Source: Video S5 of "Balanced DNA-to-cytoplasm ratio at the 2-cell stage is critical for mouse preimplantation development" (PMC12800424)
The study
The authors change the ploidy or cytoplasmic volume of parthenogenetic mouse embryos (oocytes activated without sperm) at different times, and follow cell division and development in vitro.

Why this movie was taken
It follows embryos whose D/C ratio was halved late in the 1-cell stage, labelled 1G2-D/C0.5. Diploid 1-cell embryos were held in late G2 with a CDK1 inhibitor (Ro-3306), one of the two pronuclei was removed with a glass needle at 13-15 h post-activation (hpa), and the inhibitor was later washed out. Three embryos are stacked vertically. Left: bright field, a single slice near the middle. Right: H2B-EGFP, a histone marker of chromatin (white), spinning-disk confocal, presented as a Z-projection. The printed clock (h:min, taken as hpa) runs from 15:00 to 22:25 over 90 frames, so about 5 min per frame. Scale bar 20 µm.

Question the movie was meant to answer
How do the chromosomes and the cell behave during the first mitosis in embryos that have lost one pronucleus, and when do the events happen in each embryo?

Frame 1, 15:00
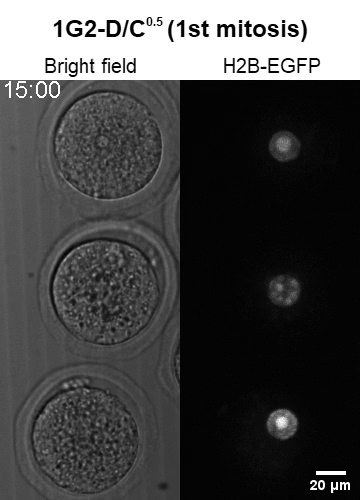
Each of these three cells is an activated mouse egg inside its zona pellucida, about to attempt its first mitosis with half its DNA in a nearly full-sized cytoplasm. A diploid parthenogenetic embryo normally carries two haploid maternal pronuclei. In G2 both have replicated, and CDK1-cyclin B then drives chromosome condensation and nuclear envelope breakdown. Mouse eggs lack centrioles, so microtubules organize a spindle from acentriolar organizing centres. Once the checkpoint is satisfied, the APC/C triggers anaphase and cytokinesis follows. With one pronucleus removed, 20 replicated chromosomes should remain, and the experiment asks whether they align, segregate and divide the cell on time when the cytoplasm is in excess.

All three embryos are still in interphase, presumably late G2: each is round and uncleaved, about 70 µm across, with one pronucleus of about 20 µm, consistent with successful enucleation. H2B-EGFP is confined to a smooth-edged sphere with no separate chromosomes, so the envelope is probably intact. The marker concentrates in one large central body in two embryos and in several patches in the middle one; these probably reflect nucleolus precursor bodies and the chromatin around them. The frame cannot show whether CDK1 is still inhibited or just released.

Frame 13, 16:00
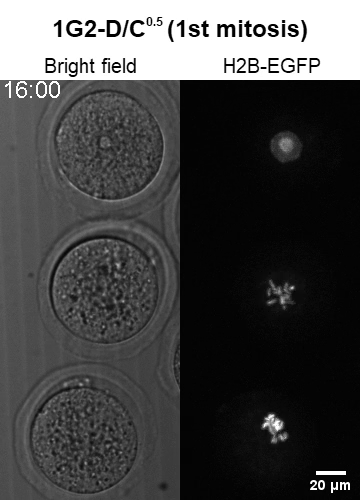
The middle and bottom embryos have entered mitosis, so CDK1 must now be active in both, which settles the earlier uncertainty for these two. The bottom embryo leads: its chromatin resolves into thick threads by 15:20, while the middle one shows clear threads around 15:30. In both, the smooth round nuclear boundary and diffuse H2B-EGFP disappear between 15:30 and 15:40, the best sign of envelope breakdown. The chromosomes first draw into a tighter cluster, then loosen by 16:00 into separate short rods in the middle embryo and a clump with a few outlying chromosomes in the bottom one.

This is prometaphase, with no metaphase plate yet. In normal mouse zygotes, microtubules assemble around the chromosomes and push and pull them as a spindle forms; that probably drives the spreading here, though the spindle is unlabelled. The top embryo keeps its intact-looking pronucleus and central body, so it remains in G2, perhaps because CDK1 activation is slower there.

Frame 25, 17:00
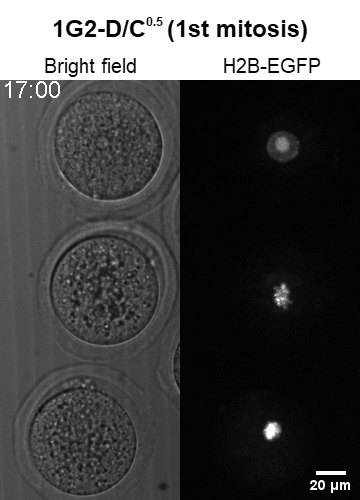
The chromosomes of the two mitotic embryos are congressing, as expected if a bipolar spindle is gathering them toward its equator. In the middle embryo the scattered rods draw together mostly between 16:10 and 16:30, narrowing from about 20 to 12 µm across. The cluster then stays elongated with ragged edges, suggesting a forming plate. In the bottom embryo the outlying chromosomes rejoin the main mass by about 16:20, and the last projecting arms are drawn in by 17:00. Its compact, rounded mass could be a plate seen obliquely, since the Z-projection hides depth.

Neither embryo has separated its chromatids or begun to furrow, 80-90 min after envelope breakdown, although both chromosome masses have been compact for half an hour or more. Such a wait is typical of the first mouse mitosis: in normal one-cell embryos cyclin B1 loss begins about 48 min after envelope breakdown, anaphase follows at a median of 96 min, and blocking the spindle checkpoint shortens this by only about 10 min (PMC5575289). Slow APC/C activation, with some checkpoint restraint, therefore probably sets the pace here too. The top embryo remains in interphase with its pronucleus intact: its central body fades in bright field but persists in H2B-EGFP, so it has probably just left the imaged slice.

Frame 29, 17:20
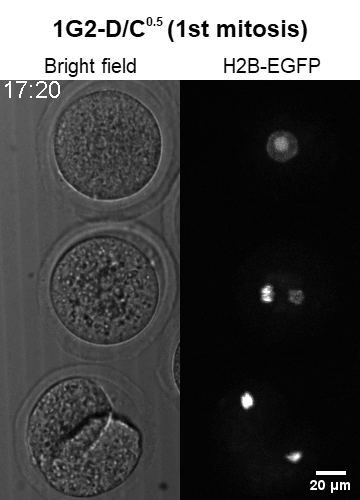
Both mitotic embryos have passed the metaphase-anaphase transition, so APC/C has presumably destroyed securin and cyclin B, freeing separase to cut cohesin. The bottom embryo goes first: its chromosomes form two sets by 17:05, about 90 min after envelope breakdown. They move from roughly 15 to 31 µm apart in five minutes, then slow, reaching about 49 µm by 17:20. Such a long travel probably includes spindle elongation.

Its cortex flattens on one side at 17:10, and a deep notch follows at 17:15. By 17:20 a cleft runs across much of the cell between the two sets, perpendicular to their axis. This one-sided furrow is presumably actomyosin positioned by the spindle midzone; complete division is not yet certain.

The middle embryo's chromosomes broaden at 17:15 and lie about 19 µm apart by 17:20, without a furrow. One set is dimmer, perhaps because of depth, so equal segregation cannot be judged from brightness. Neither embryo shows an obvious laggard. The top embryo remains in interphase.

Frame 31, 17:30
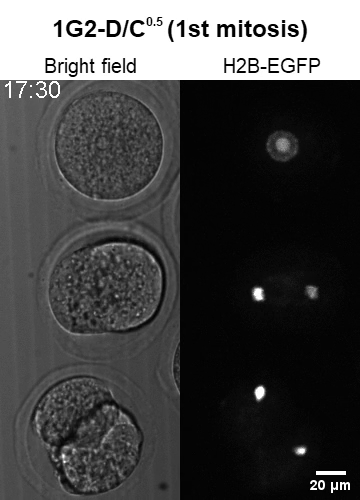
The middle embryo is in late anaphase and is starting to change shape for cytokinesis, repeating the bottom embryo's sequence about 15-20 min later. Its chromosome sets move from about 19 to 31 µm apart by 17:25, then slow, reaching about 36 µm by 17:30. The cell lengthens along this axis and its cortex flattens near the equator by 17:30, probably as spindle signals activate RhoA and actomyosin there. No clear furrow has formed yet.

The bottom embryo has stopped separating its chromosomes: the sets stay about 47-49 µm apart and become smoother and more compact, consistent with telophase. Its cleft now reaches the opposite side, where the surface roughens at 17:25 and a notch follows, so ingression is no longer one-sided. A second curved boundary in the lower half is probably folded or overlapping membrane, since only two chromatin masses are visible. Abscission cannot be judged here.

The top embryo still keeps its pronucleus, so it remains in interphase.

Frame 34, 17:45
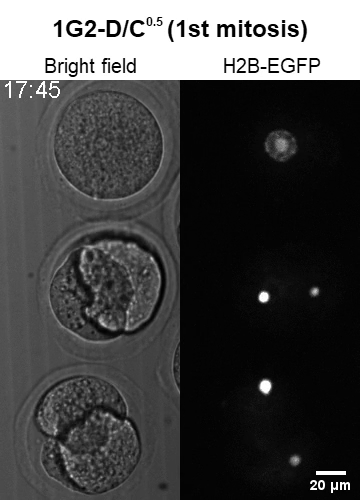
The middle embryo undergoes cytokinesis while its chromosomes enter telophase. Its cortex indents at the equator by 17:35, and by 17:45 a ragged cleft separates two domed cell bodies, each with one chromatin mass. The sets reach about 38-39 µm apart at 17:35-17:40, then lie about 34 µm apart, so anaphase movement is over. Both have rounded into smooth, compact balls, probably as new nuclear envelopes assemble. Overlapping outlines suggest one daughter lies partly over the other, and abscission remains unproven.

The bottom embryo's daughters are rounding up and settling in the zona: the fold-like boundary becomes a rounded zone beside the cleft, as expected where one daughter overlaps the other, and the masses are now about 53 µm apart along a turned axis, probably because the cells shifted. A small lobe beside the cleft has no detectable chromatin; it could be an overlapping part of a daughter or an anucleate fragment.

The top embryo's H2B-EGFP turns grainy inside a still-round pronucleus by 17:45, suggesting that chromosome condensation is beginning, more than two hours behind the others.

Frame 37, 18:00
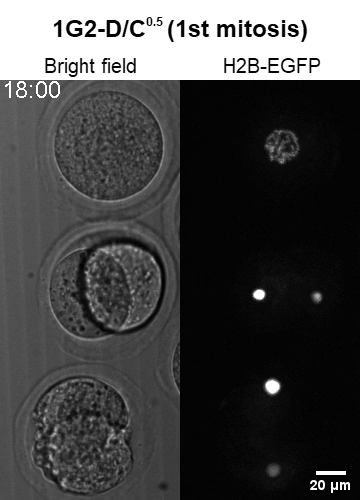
The top embryo commits to mitosis in this interval. At 17:55 its pronucleus is still round with a central body, but by 18:00 the body and diffuse H2B-EGFP are gone, leaving fine threads around a slightly uneven outline. CDK1 activity has probably condensed the chromosomes, dispersed the nucleolus precursor body and begun, or just completed, envelope breakdown. That is about 2 h 20 min behind the others; its later progress will show whether mitosis itself is also slow.

The middle embryo's daughters round up as the ragged cleft edge smooths by 17:55, probably as cortical contractility relaxes. Their chromatin masses drift to about 39 µm apart and remain compact.

In the bottom embryo, both masses enlarge, the upper to about 10 µm, and the lower one dims, consistent with nuclei reforming and chromatin decondensing, though depth may contribute. Its surface becomes ruffled and the cleft less distinct, suggesting cortical blebbing or overlapping daughters. Furrow regression is possible, but notches persist on both sides and the masses stay about 56 µm apart.

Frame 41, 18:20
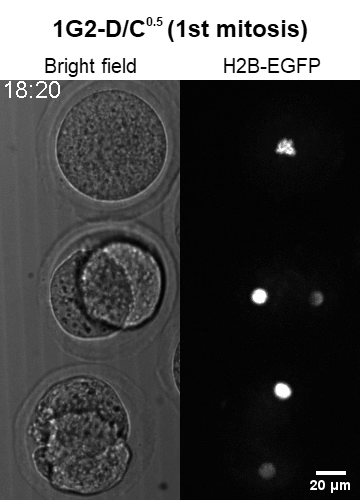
The top embryo completes nuclear envelope breakdown and enters prometaphase. Diffuse H2B-EGFP begins to spill into the cytoplasm at 18:00 and levels off by 18:05, so the envelope fails between 17:55 and 18:05. Its thread network, about 23 µm across at 18:00, contracts to about 18 µm by 18:05 and to a lumpy cluster of about 13 µm by 18:10, then hardly changes. In other mouse preimplantation embryos a nuclear F-actin network gathers the chromosomes within minutes of envelope loss, without microtubules (PMC12719554). The same network probably acts here, though actin is unlabelled. The other two embryos also clustered before loosening, so this late embryo follows the same opening sequence; loosening is not yet evident.

The middle embryo's daughters are rebuilding nuclei: both chromatin masses swell, the brighter from about 8 to 10 µm, as expected when import and decondensation resume.

The bottom embryo's nuclei also enlarge, and the lower one grows more diffuse. Notches persist on both sides and a curved boundary lies between the masses, about 54 µm apart, favouring overlapping daughters over furrow regression. Blebs or fragments remain possible at the ruffled margin.

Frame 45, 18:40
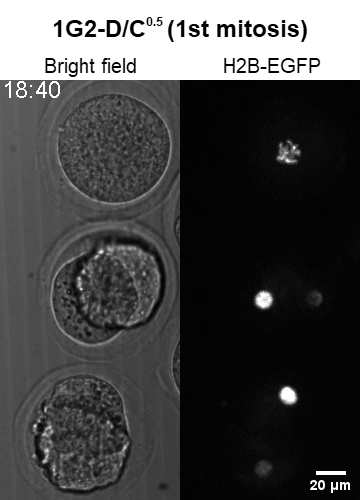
The top embryo is now in open prometaphase, the loosening step the other two embryos went through. Its compact cluster holds until about 18:20, starts to open at 18:25-18:30, and by 18:40 has spread from about 13 to 16 µm as separate short rods. Opening begins about 25-30 min after envelope breakdown, against 10-20 min in the other embryos, so this step is slower here, although most of the embryo's lateness still comes from mitotic entry. Microtubules are probably pushing and turning the chromosomes as a spindle organizes; no plate is visible.

The middle embryo's nuclei keep rebuilding: the brighter swells from about 10 to 11 µm and turns mottled, consistent with decondensing interphase chromatin. From about 18:30 the overlying daughter's smooth outline crinkles, as the bottom embryo's did earlier, suggesting a shared phase of cortical remodelling after cytokinesis.

The bottom embryo's margin stays heavily ruffled and its notches become shallower. Its nuclei remain about 51 µm apart, so daughters pressing together is plausible, but furrow regression is not excluded.

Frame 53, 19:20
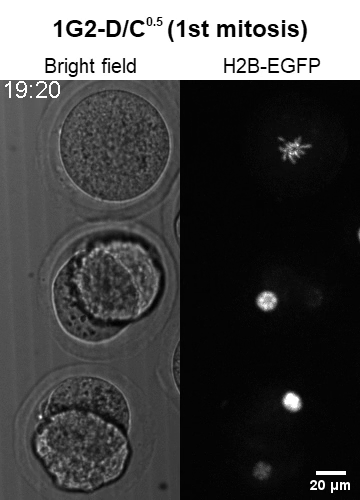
The top embryo is still in prometaphase about 80 min after envelope breakdown. Its chromosomes, first loose rods, open between 18:45 and 19:05 into a star about 22 µm across, with arms radiating from a crowded centre, and then hold that form. Microtubules probably hold the centromeres near the spindle while pushing the arms outward. No edge-on plate is visible, although an early plate viewed along the spindle axis could look like this. The middle embryo had gathered its chromosomes by this stage, so congression now also seems slower here.

The bottom embryo resolves into two blastomeres, a smooth dome and a rough-surfaced partner, along a boundary that becomes continuous by about 18:55-19:00. With one nucleus in each, this argues strongly against furrow regression. The ruffled margin retracts, probably as cortical contractility subsides.

The middle embryo's brighter nucleus reaches about 13 µm, with H2B-EGFP forming patches around darker areas, probably nucleolus precursor bodies. Its sister fades to a faint rim. Decondensation spreads the marker but should not remove it, and the sister's total signal has more than halved since 18:20 while the brighter nucleus's total has not fallen. The sister, in the overlying daughter, is therefore probably slipping out of the imaged depth as well as decondensing.

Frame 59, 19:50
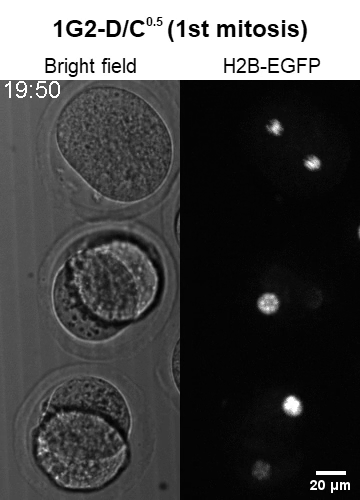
The top embryo enters anaphase between 19:40 and 19:45, so APC/C and separase have presumably released its sister chromatids. Its star first draws in, from about 22 to 15 µm by 19:40, as the last chromosome arms retract. Two sets then lie about 14 µm apart at 19:45, one with trailing arms, and 35 µm at 19:50, too far for chromosome-to-pole movement alone, so the spindle is probably elongating. No laggard remains at 19:50. The cell lengthens along this axis and its cortex flattens on one side between the sets, without a furrow yet.

Envelope breakdown to anaphase took about 105 min, only 5-10 min longer than in the middle embryo, so slower congression cost little time. The chromosomes were drawn in for only about 15 min before separating, against 35-50 min in the other two embryos. Anaphase onset therefore seems to follow time since envelope breakdown more than time since gathering, as if APC/C activation runs on its own clock. Because the sets separate largely in the image plane, an end-on plate at 19:20 would have required the spindle to rotate.

The other embryos remain two-celled in interphase, and the bottom embryo's rough daughter rounds and smooths.

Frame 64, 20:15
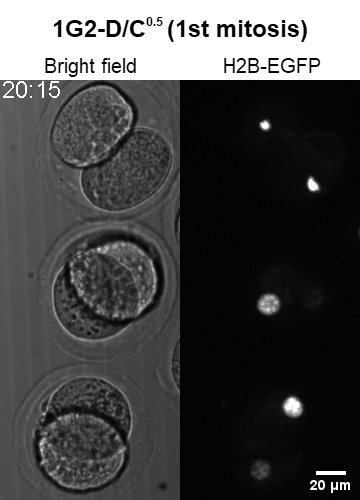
The top embryo completes anaphase and divides into two blastomeres of roughly equal size, with one chromatin mass in each. Its chromosome sets move from about 35 to 44 µm apart by 19:55, then nearly stop, so spindle elongation has probably ended. The cortex pinches on both sides at 19:55, the cleft crosses most of the cell by 20:00, and a continuous boundary separates the daughters by 20:05, as expected for an actomyosin ring closing at the midzone. This comes about 15-25 min after anaphase onset, similar to the other embryos, so late mitotic entry did not visibly slow exit.

Both sets lose their streaked anaphase texture and compact, consistent with telophase. One keeps a tapered tip that could be trailing chromosome arms, but no bridge or separate laggard is visible. The later increase to about 51 µm probably reflects daughters shifting; abscission remains unproven.

The other embryos stay two-celled, with interphase nuclei essentially unchanged.

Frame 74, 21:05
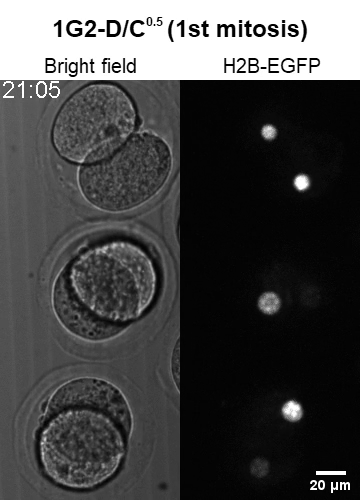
The top embryo's daughters are leaving mitosis and rebuilding nuclei. The tapered chromatin mass becomes oval by 20:30 and nearly round by 20:40, so its tip was probably a group of trailing arms drawn into the main nucleus; no micronucleus is visible. Both masses then swell to about 9-10 µm, and one dims and turns grainy by 21:05, consistent with resealed envelopes, nuclear import and decondensation. This comes about 80 min after anaphase onset, broadly like the middle embryo, so nuclear recovery is not markedly delayed either.

The nuclei approach each other, from about 51 to 40 µm apart, while the outer cell outlines shift little. They therefore move mostly within their cytoplasm, probably along microtubules. The contact itself does change: from about 20:45 one daughter spreads partly under its partner, leaving an overlap up to about 10 µm wide, so cell movement may add a little. A small dark lobe appears beside the cleft from 20:40, possibly a bleb or fragment, and the nearby cortex begins to crinkle by 21:05, perhaps the remodelling seen in the other embryos.

Those embryos remain two-celled in interphase, without renewed condensation.

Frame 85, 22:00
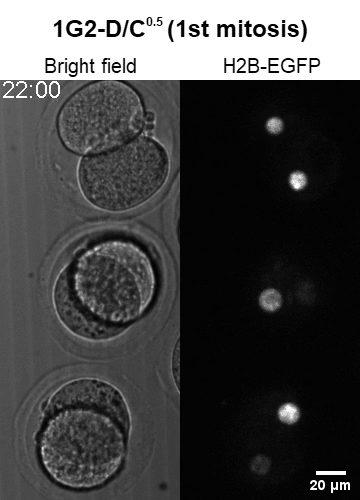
The top embryo's daughters continue their return to interphase. Both nuclei swell slightly, to about 10-11 µm, and the brighter one loses its uniform glare and turns grainy like its sister, as expected if nuclear import and chromatin decondensation continue. The two stay about 40 µm apart, so their earlier approach has stopped; the pair turns slightly, and the daughters still overlap.

The crinkling I noted near this cleft stays local. By 21:40-21:50 it has resolved into a few small round bodies that persist to 22:00, favouring cytoplasmic fragments over blebs that retract. They contain no detectable H2B-EGFP, so no chromosome loss is evident.

The older embryos remain two-celled, without condensation. Their nuclei keep approaching, from about 44 to 39 µm apart in the bottom embryo and from about 27 to 23 µm in the middle one, while the outlines barely change, suggesting movement within the cytoplasm. The middle embryo's faint sister also regains some H2B-EGFP, as expected if it is moving back into the imaged depth. In both embryos the brighter nucleus becomes less patchy, consistent with ongoing interphase reorganization. In other mouse embryos the second cell cycle lasts most of a day, so no new mitosis is expected yet.

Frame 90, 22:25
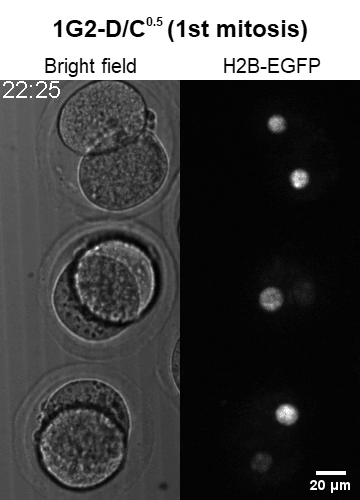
All three embryos remain two-celled in early interphase, with little visible change. None of their nuclei recondenses, and no micronucleus appears. The nuclei edge closer without a matching shift in cell outlines, from about 39 to 36 µm apart in the bottom embryo and 23 to 22 µm in the middle one, probably along microtubules. The top embryo's nuclei stay about 40 µm apart, and the small bodies beside its cleft persist without detectable H2B-EGFP, again favouring cytoplasmic fragments.

Taken together, one pronucleus's chromosomes were enough to support chromosome separation and cleavage in a nearly full-sized cytoplasm. Anaphase followed envelope breakdown by about 90-105 min in every embryo, although the top one entered mitosis nearly two and a half hours late and gathered its chromosomes more slowly. Normal one-cell mouse embryos take a median of 96-111 min (PMC5575289), so this mitosis is not obviously prolonged. The main variation lies in the timing of mitotic entry, perhaps reflecting uneven recovery from the inhibitor or manipulation. Without matched controls, a modest D/C effect on duration cannot be excluded, and the projection cannot prove equal chromosome numbers.

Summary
Each embryo took the replicated chromosomes of one pronucleus through mitosis in a nearly full-sized cytoplasm. CDK1 presumably drove condensation and envelope breakdown, an unlabelled spindle gathered the chromosomes, APC/C presumably released the chromatids, and the cortex cleaved between them. All three were in interphase at 15:00. Envelopes failed at 15:30-15:35 in the bottom embryo and 15:35-15:40 in the middle one, when diffuse H2B-EGFP spilled into the cytoplasm. The bottom began anaphase by 17:05 and furrowed by 17:15; the middle began at 17:15-17:20 and cleaved by 17:35-17:45. The top stayed in interphase until about 18:00, then separated its chromatids at 19:40-19:45 and divided by about 20:05. In every embryo the chromosomes clustered, loosened, regathered and split into two sets without an obvious laggard, bridge or micronucleus. Each daughter then rebuilt one nucleus, which swelled as its chromatin decondensed. All were two-celled in interphase at 22:25. Excess cytoplasm therefore did not prevent chromosome separation or cleavage here.

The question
The movie answers this clearly for timing and outcome, partly for fidelity. Envelope breakdown to anaphase took about 90 min in the bottom embryo, 95-100 min in the middle one and 105 min in the top one (15:35 to 17:05; 15:40 to 17:15-17:20; 18:00 to 19:45). Normal one-cell mouse embryos take a median of 96 or 111 min, depending on the reporter (PMC5575289), so mitosis is not obviously prolonged. Furrowing followed anaphase by 10-20 min (17:15-17:45, 19:55-20:05). All three formed two nucleated daughters (18:20, 20:15, 22:25). The projection cannot count chromosomes, so equal segregation is unproven, and the spindle and checkpoint are inferred. Without matched controls in the movie, a small effect on duration or fidelity remains possible. A clean first division does not guarantee the next: in the study's movie of the second mitosis, one such embryo divides while another fails to segregate and cleave.

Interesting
1. Mitotic entry varied by almost 2.5 h, but mitotic duration by only about 15 min. The top embryo spread its chromosomes late and had them drawn in for only about 15 min before anaphase, against 35-50 min in the others. In normal one-cell embryos slow APC/C activation sets much of this long mitosis, proposed to give two pronuclear chromosome sets time to unite (PMC5575289); it stays long here with one. A cytoplasmic timer is a guess from three embryos. Image cyclin B1 loss in sham-operated and enucleated embryos, with and without a checkpoint inhibitor.

2. Sister nuclei draw closer in projection after division: about 51 to 40 µm (top), 38 to 22 µm (middle, 18:20-22:25) and 56 to 36 µm (bottom). Microtubules may centre each nucleus or pull it toward the contact. Confidence is moderate, since daughters also shift and overlap. Track nuclei in 3D with low-dose nocodazole.

3. Sister nuclei differ strongly in H2B-EGFP in the middle and bottom embryos, less in the top. In the middle embryo the faint sister's total signal more than halves between 18:20 and 19:20, then partly recovers by 22:25. DNA content would not change this way, so depth is likeliest, as the dim nuclei lie in the overlying daughters. Unequal chromatin is still not excluded. Count kinetochores in fixed daughters, or image from both sides.

